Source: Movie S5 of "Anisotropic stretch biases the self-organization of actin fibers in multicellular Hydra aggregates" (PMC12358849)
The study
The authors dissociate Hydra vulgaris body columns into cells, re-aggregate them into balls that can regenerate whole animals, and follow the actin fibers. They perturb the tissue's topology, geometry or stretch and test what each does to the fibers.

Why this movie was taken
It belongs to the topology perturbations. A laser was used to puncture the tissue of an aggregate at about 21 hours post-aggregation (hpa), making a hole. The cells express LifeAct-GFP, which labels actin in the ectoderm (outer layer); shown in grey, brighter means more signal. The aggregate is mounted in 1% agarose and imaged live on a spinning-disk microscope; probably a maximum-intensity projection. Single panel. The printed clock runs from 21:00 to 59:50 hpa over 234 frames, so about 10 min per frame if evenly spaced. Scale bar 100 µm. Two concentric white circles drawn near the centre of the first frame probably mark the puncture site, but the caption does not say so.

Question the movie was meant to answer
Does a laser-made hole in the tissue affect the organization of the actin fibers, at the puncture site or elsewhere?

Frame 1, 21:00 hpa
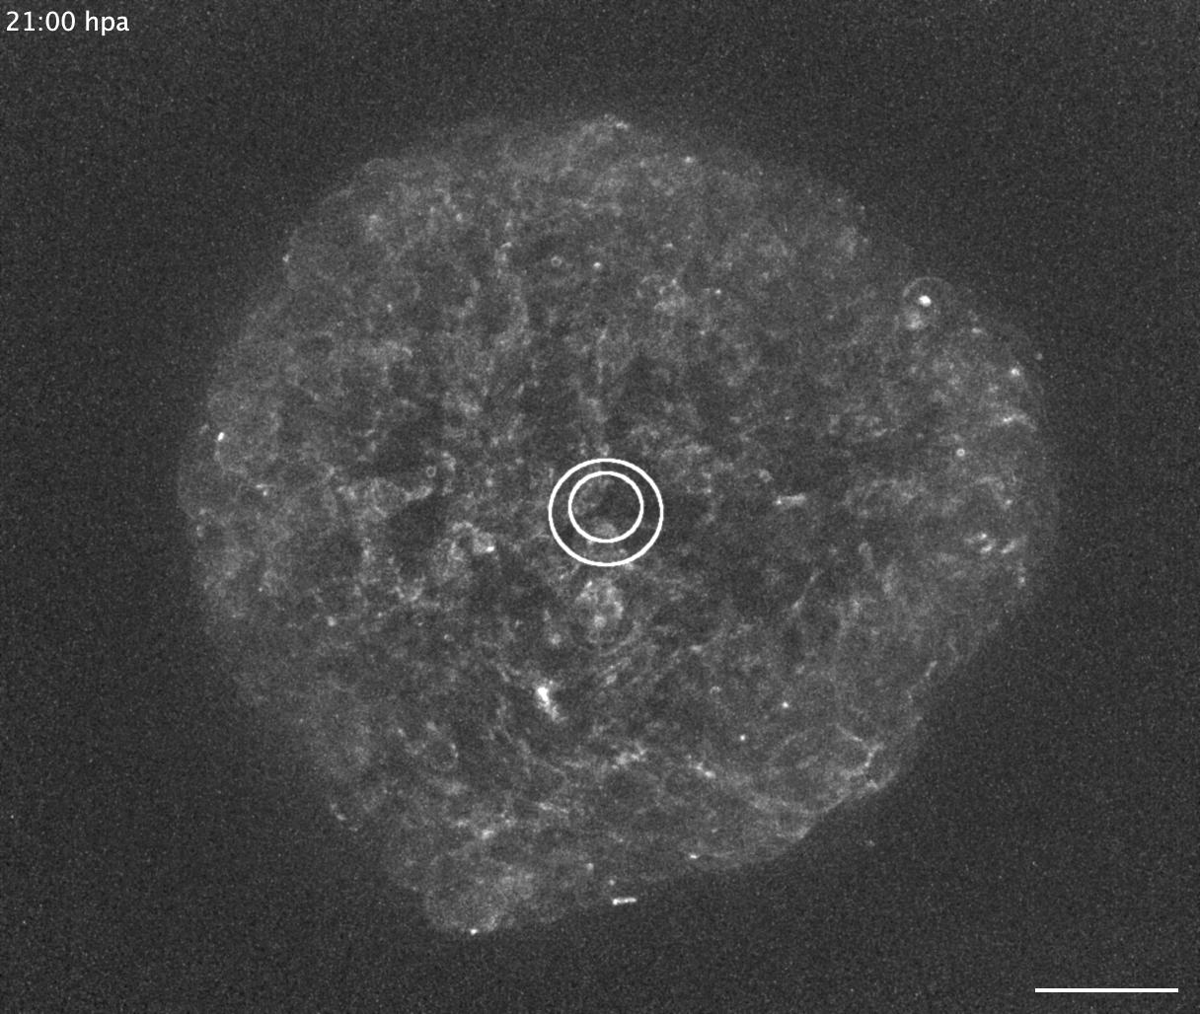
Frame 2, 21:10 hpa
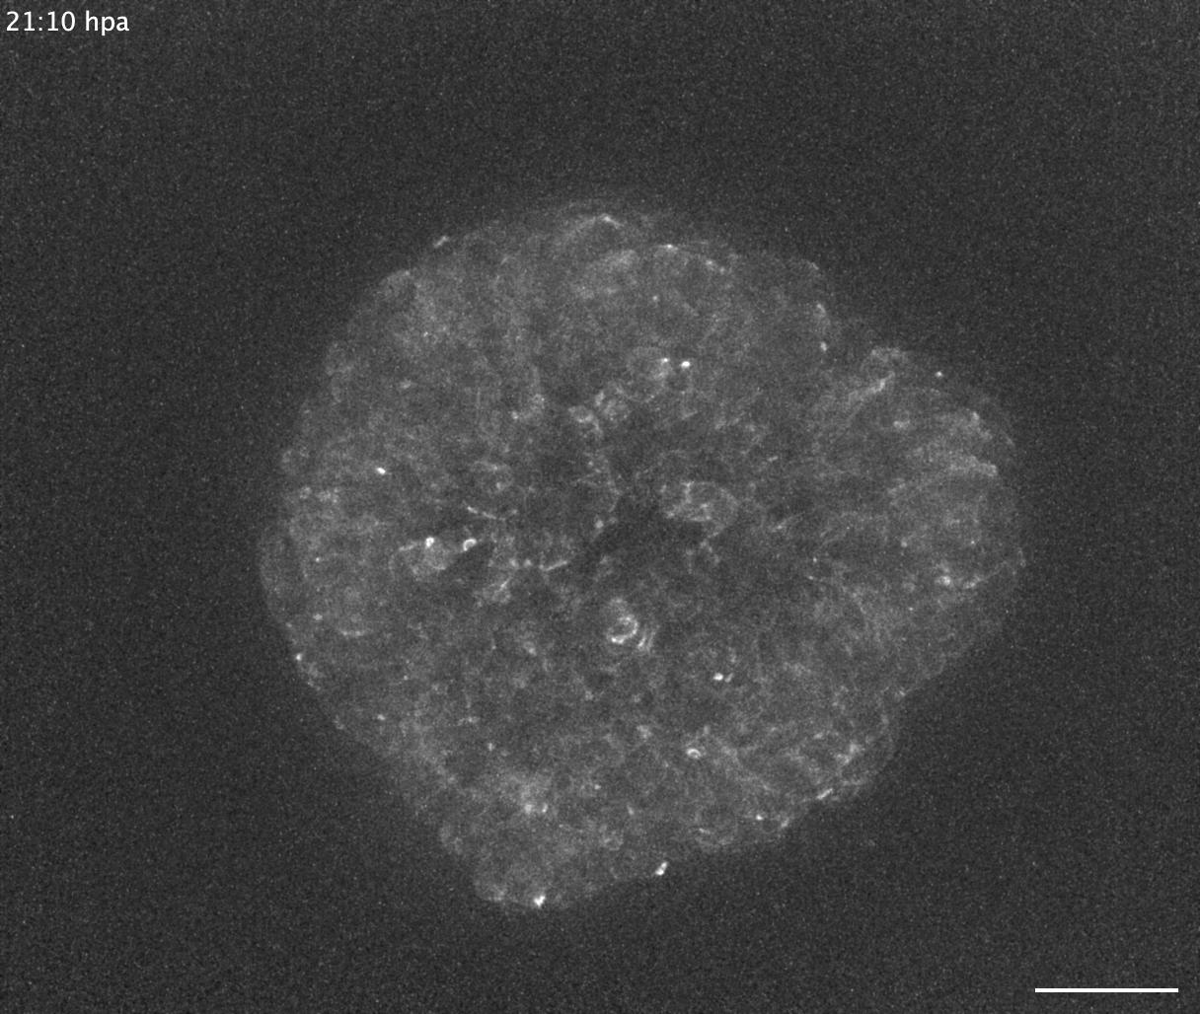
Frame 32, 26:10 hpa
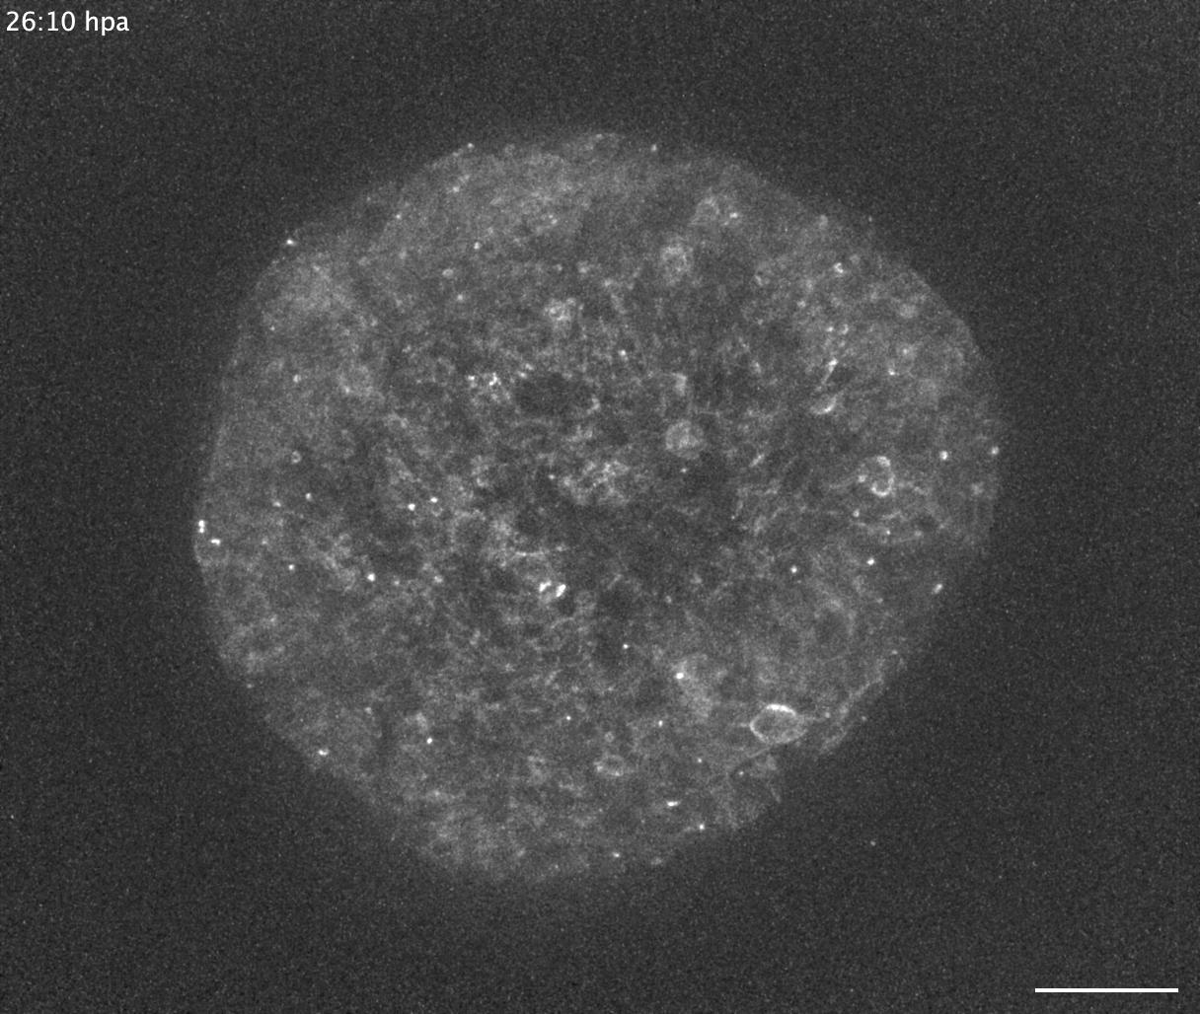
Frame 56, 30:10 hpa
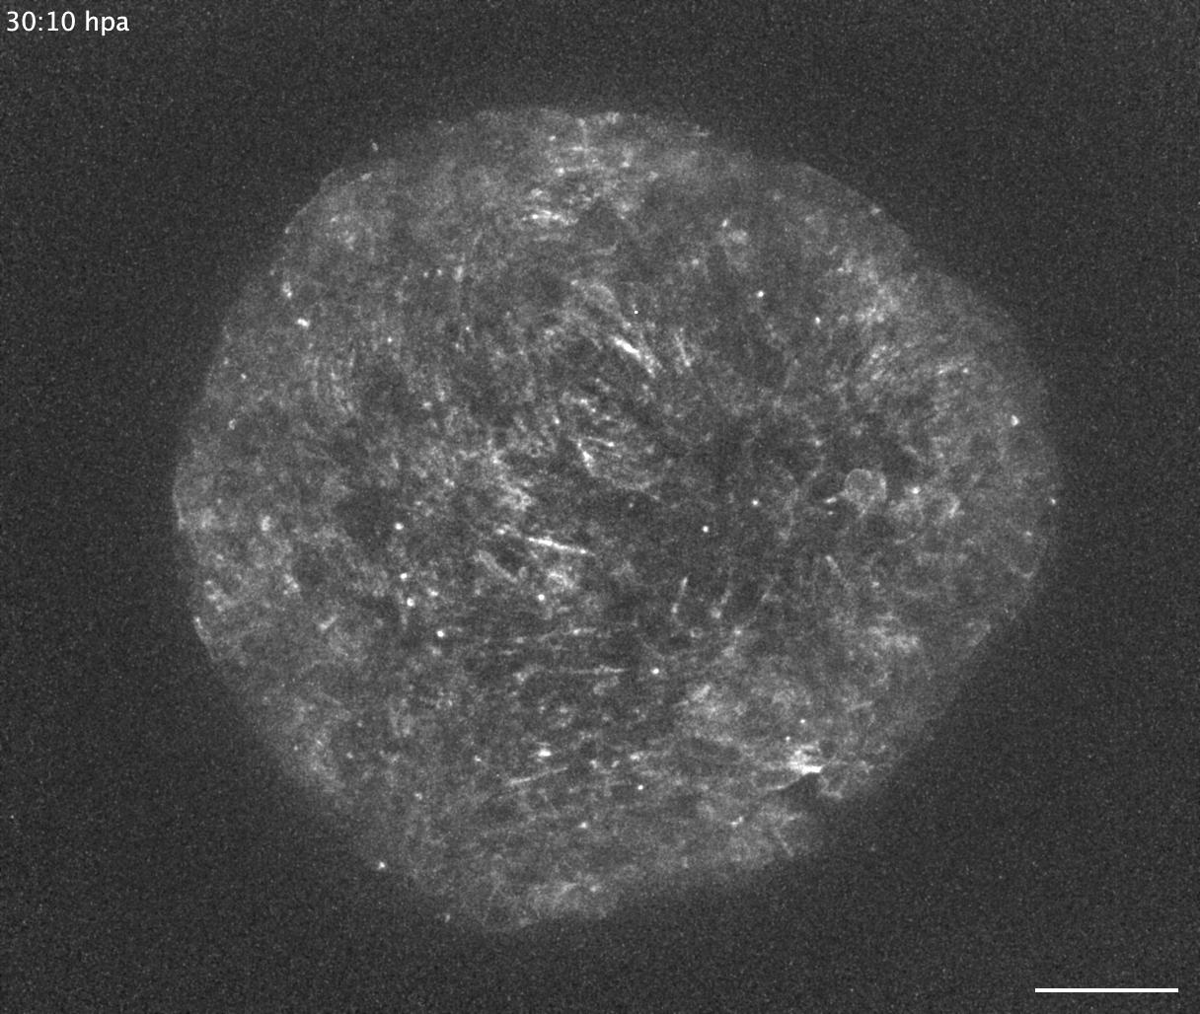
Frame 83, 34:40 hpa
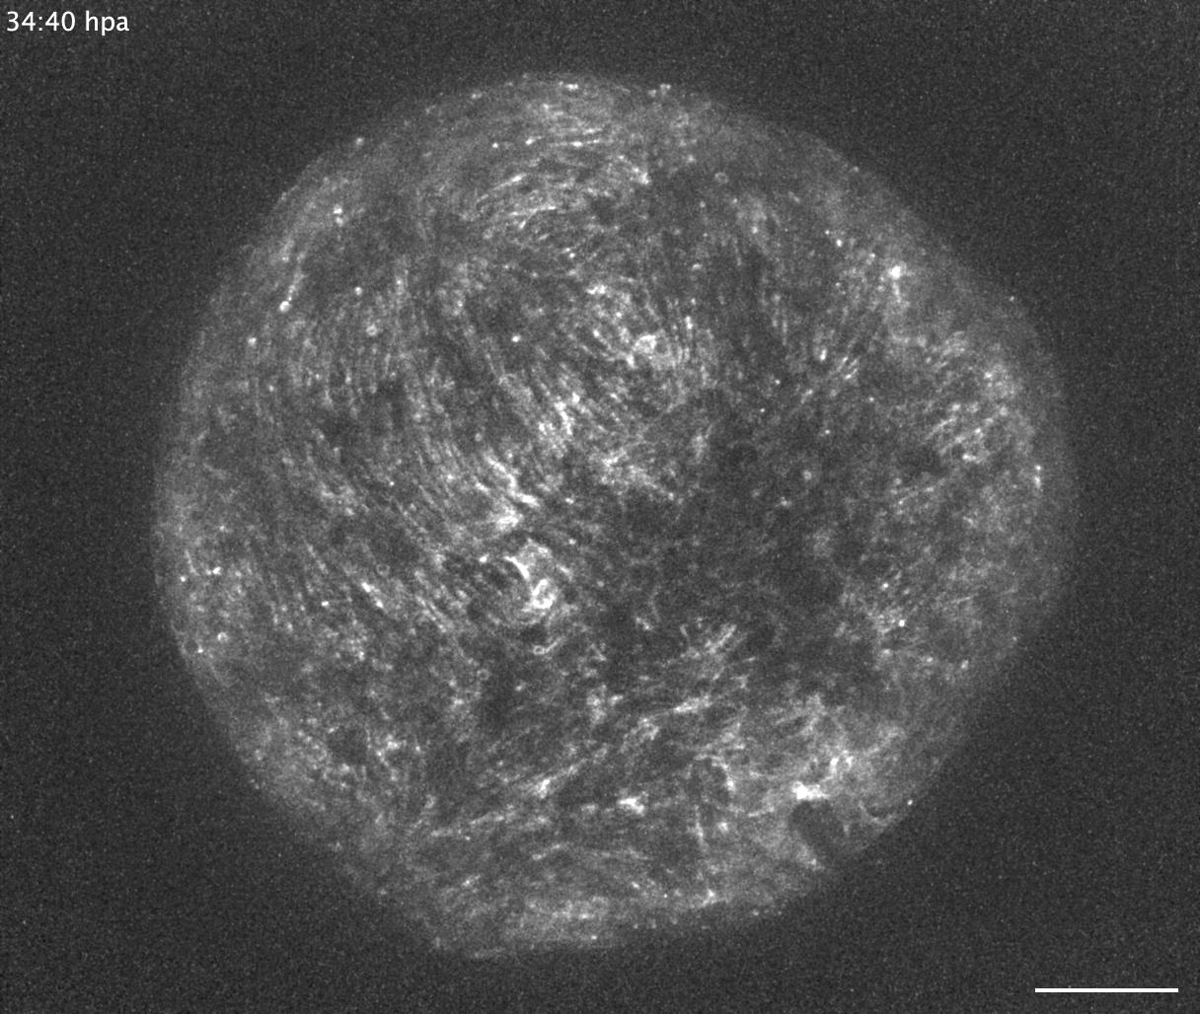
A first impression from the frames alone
Post-puncture actin star and the later fiber whorl occupy nearly the same place for about 12 h. Seen: the focus that brightened by 22:50 and radiated strands by 23:40 is followed in the sampled frames by bright spots or clumps at almost the same position (25:20, 26:30, 28:40, 29:50). The small curved swirl at 33:10 and the tangled focus at 34:40 lie there too. Inference: a local contractile or wound-repair focus could persist and seed a defect in the fiber pattern. This would be the most direct link between the puncture and later order. The earlier notes describe the star and swirl separately and leave the swirl's origin untraced. The site is near the projection centre, where swelling moves tissue little, so coincidence is plausible.

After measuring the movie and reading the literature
Wound star and later fiber swirl are different patches
In this one punctured Hydra cell ball, the bright actin star near the laser wound and the fiber swirl seen about ten hours later look as if they share a place, but tracking shows they come from two neighbouring tissue patches about 50-80 micrometres apart.

First, what could not be tested: there is one punctured aggregate, with one star and one swirl, and no matched unpunctured control. No claim about causes, or about punctured aggregates in general, can be made.

The question was whether the actin star seen after the puncture persists and becomes the fiber swirl of about ten hours later. Both structures are visible. The star forms by frame 12, peaks at 13-15 and fades to background by about frame 38. The swirl is clear at frames 72-79. In the image they are about 42 µm apart, so the first reader's impression is understandable.

They are not the same patch. At frames 12-28 a second clump lies below right of the star, and both are seen together. Patch matching at three sizes carries the star up and away, while the swirl tracks back to the second clump. Independent optical flow gives the same result. In 4 of 4 runs the tracks stay separate, at 51-82 µm. The later bright clumps cited as continuity belong to the second patch.

The fiber field broadly agrees. Over frames 50-80 the tracked wound reads zero winding in 25-29 of 31 frames, depending on radius; the swirl patch reads +1/2 in all 7 frames 73-79 at a 40 px radius. Against this, the wound reads +1/2 at all three radii in one frame, 72, and in scattered frames at one or two radii, and the swirl reading is noisy before frame 73. So 'no lasting defect at the wound' is supported here; 'not even transiently' is consistent but not proved by this noisy measure.

The wound is not unusually close to +1/2 cores: median 77 µm, against 48 µm for random points. Actin stars appear in S10, where the hole was in the agarose, and swirls in unpunctured S2, one aggregate each.

The paper states that no defect developed at the puncture and tracks the site in Fig. S3A. Its 24 hpa arrow points at the star; its 30 hpa arrow lies about 20 µm from my track. At 36 hpa we differ by 50-70 µm, but both positions are away from the swirl. Fig. 3 does not show this experiment.

That the star descends from the puncture is inferred: the site could not be matched across the deflation between frames 1 and 2. An effect of the wound on neighbouring tissue cannot be excluded, but nothing here favours it. The finding is best read as a coincidence of position, and the paper already holds the main answer.

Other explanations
1. The same wound cells persist and seed the swirl (first reader): about 4%. For: loose coincidence in the image; +1/2 at the wound in frame 72. Against: 0 of 4 tracking runs join them; both visible together; the frame 72 reading does not persist.
2. The wound acts on the neighbouring patch: about 4%. For: only 50-80 µm away; the clump lies just outside the recoil circle in frame 1. Against: the wound is no closer to +1/2 cores than random points (median 77 against 48 µm, frames 60-87); of 6 cores lasting at least 6 detections, the nearest averages 91 µm and 5 average 157-227 µm. One sample cannot exclude it.
3. Tracker failure or focus change: about 2%. Against: two methods and three patch sizes agree, the round trip closes, and the authors' 24 and 30 hpa arrows agree. For: low single-step correlations on the star track.

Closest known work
PMC12358849 (source; opened) is the nearest: same movie, puncture tracked, no defect reported there. What is left as new is only the adjacent short-lived swirl and the numerical separation, both minor.
PMC11925399 (opened, passages): in regenerating Hydra fragments rupture holes form at actin foci where defects emerge. Same: hole, actin focus and defect. Differs: spontaneous holes in inherited fibers, with foci preceding holes.
PMC5735930 (opened, passages): Clytia wounds close by crawling or purse string; no fiber defects.
PMC8049744 (abstract only): puncture wounds induce ectopic oral structures in Hydra; not about fibers.
PMC11740953 (abstract only): compression creates actin defects in Hydra; not laser holes.

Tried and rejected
Matching the puncture from frame 1 to 2: ambiguous (0.32 vs 0.28); the clump only modest (0.43 vs 0.30). Counting -1/2 defects: noise-dominated, no size filter, not used. Comparing defect density of S2 (22 persistent +1/2 in about 442,000 µm², 32 frames) with the main movie (6 in about 138,000 µm², 28 frames): different microscopes and automated detection, so no rate is claimed. S10 as control is imperfect: the tissue was not deliberately punctured, but spontaneous ruptures or damage from making the agarose hole were not excluded. One run gave no output and was rerun. Cell labelling and multiple laser sites cannot be done here.

